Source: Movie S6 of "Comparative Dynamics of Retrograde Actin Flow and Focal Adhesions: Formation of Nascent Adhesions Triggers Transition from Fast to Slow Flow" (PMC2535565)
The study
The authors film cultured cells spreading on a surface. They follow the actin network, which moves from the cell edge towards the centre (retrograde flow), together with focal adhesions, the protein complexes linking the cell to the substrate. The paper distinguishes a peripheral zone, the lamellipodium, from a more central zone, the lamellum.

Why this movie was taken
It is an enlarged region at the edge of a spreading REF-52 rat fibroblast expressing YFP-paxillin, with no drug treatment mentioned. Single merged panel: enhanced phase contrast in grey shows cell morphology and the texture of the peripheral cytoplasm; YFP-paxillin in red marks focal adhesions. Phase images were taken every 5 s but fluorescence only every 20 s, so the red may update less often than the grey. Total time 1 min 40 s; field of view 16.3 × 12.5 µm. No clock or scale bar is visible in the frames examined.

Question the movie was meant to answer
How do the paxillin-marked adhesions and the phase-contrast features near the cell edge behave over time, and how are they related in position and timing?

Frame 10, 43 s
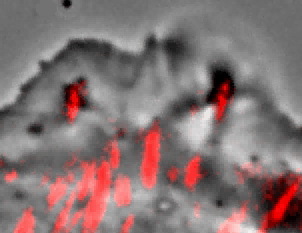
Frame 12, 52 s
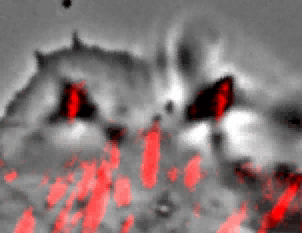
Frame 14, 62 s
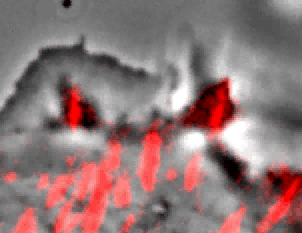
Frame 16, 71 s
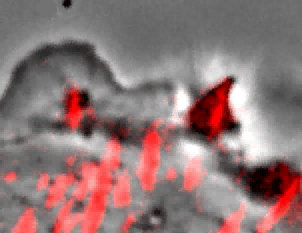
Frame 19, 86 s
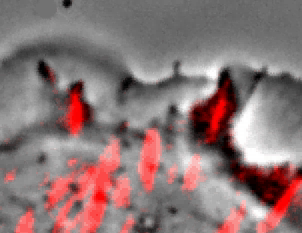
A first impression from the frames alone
Abrupt, near-simultaneous rearrangement between about 62 and 67 s, resembling a contraction pulse or tether release. Seen: in one 5 s interval the crest edge drops into a bay, the tall ruffles collapse, the dark bar running from the second anchor's base toward the far adhesion disappears at its near end while a compact wedge appears at the far adhesion, and the ring-shaped body behind the adhesions shifts inward by roughly half a micrometre. Adhesions and the fixed speck outside the cell do not shift. If the bar moved to the far adhesion it travelled much faster than the 3-6 µm/min flow, so it more likely recoiled, or dissolved at one end and condensed at the other. Inference: a brief contraction or loss of attachment at the second anchor's base relaxes or pulls several structures together. A focus change could contribute to the ring's altered look but would not produce the edge withdrawal.

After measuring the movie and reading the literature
Apparent sudden jolt is probably a camera gap
Several parts of the cell edge seem to jump together because grey images are probably further apart whenever the microscope switches to fluorescence; the edge was already pulling back and kept doing so, at about the usual actin flow speed.

First, what cannot be tested: the movies have no time stamps, no red image was taken between frames 14 and 15, and there is no myosin or traction signal. The proposed contraction pulse is one event in one cell.

A spreading fibroblast pushes out a lamellipodium, forms adhesions inside it, and may ruffle and withdraw. The reader saw several structures jump together at 14->15. The differences are real, but such jumps recur at 5 of 5 fourth transitions in this movie. They recur in S5 (18/18 above neighbour mean), S7 (15/15) and, more weakly, S9 (31/33, every third image), all of which mix phase and fluorescence; phase-only S10 shows only about 2%. In S5, S6 and S7 the jump keeps the same offset from the red update. I infer that phase images on either side of a fluorescence exposure are about 1.6-1.9 ordinary intervals apart.

S5 shows the same event in the whole cell. At that instant the opposite side also changes by 1.20 times its neighbours, its median gap value, rank 8 of 18. The S6 area changes by 1.43, rank 5 of 18. A local tether would not make the opposite side jump.

Inside S6, most changes are not confined to one step. The bay edge retracts from frame 12 to 16, 0.57 um at 14->15 and 0.52 um at 15->16. Gap-corrected speed is about 4.8 um/min, close to the paper's 4.5 um/min flow and lower than in the next interval. Ruffles change mostly earlier. The ring moves 0.34, 0.24, 0.22 and 0.11 um. 'Adhesions stayed still' has no weight because one red picture is held across frames 13-16.

Against my reading: 14->15 is the largest of the five gaps; bar and left front rank first of five after scaling, in 2 of 8 regions; and the ring was nearly still until this gap. The bar clears at one end as a wedge condenses at the other, although the wedge had begun to darken and the near end darkens again later. A small local rearrangement therefore remains possible.

The visible biology is ordinary. Fig. 2C shows ruffling, withdrawal and regrowth by a new adhesion, and REF52 edges are reported to retract for 28±21 s over 1.2±0.8 um (PMC4167701). What triggers this withdrawal is untested. The lesson is limited to these movies: check frame spacing before reading simultaneity.

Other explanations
1) Contraction pulse or tether release (0.08). For: bar clears while far wedge condenses, ring drift begins, largest of the 5 gaps. Against: bay speed about 4.8 um/min across the gap and faster afterwards; ruffles fade earlier and rank last of 5; ring moves on for three frames; whole-cell jump at the same transition. Test needed (myosin, traction, faster imaging) cannot be run.
2) Ordinary retraction beside a new adhesion: the biology underneath the preferred reading. For: 3-7 um/min against the paper's fast flow of 4.5; Fig. 2C shows ruffling, withdrawal, regrowth. Cause of the withdrawal is untested.
3) Drift: excluded by the speck. Focus change: may alter the ring's look (NCC 0.72); not separately measured.
4) Codec keyframes (0.02): unlikely, since the phase follows the red update and S9 has period three.
5) Bar travelled bodily to the far adhesion: not supported; the far end darkens beforehand, but not excluded at this sampling.
Remaining about 0.05: other or mixed causes.

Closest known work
PMC2535565 (opened): same movie; reports adhesion, ruffling, withdrawal, regrowth, boundary advance and fast flow 4.5 um/min; no jolt. Nearest separate paper PMC4167701 (opened, passages): spreading REF52 edges protrude 38±30 s, retract 28±21 s over 1.2±0.8 um beside filopodial adhesions; the bay here, about 20-25 s and 1.8 um, fits that; differs in marker (beta3-integrin) and does not treat frame spacing. PMC3086868 (abstract only): keratocyte edge dynamics, more distant. Left as new: nothing biological; only a caution about frame spacing in these movies. Five searches showed no matching jolt; the periodic-contraction papers cited by the source were not found.

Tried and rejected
Drift (none). Codec keyframes. Unrotated match of S6 to S5 failed (0.42); rotated by -30 degrees it gave 0.94-0.96 with a constant 49-frame offset in 7 of 7 frames tried. Threshold edge finder failed at ruffles and was replaced by gradient tracking checked by overlay, used only for columns 118-142, frames 12-17. Ring tracking after frame 17 is too near the border. Cell-free background in S5 was unusable: the first attempt stopped with an error and other patches were clipped or contained structure.

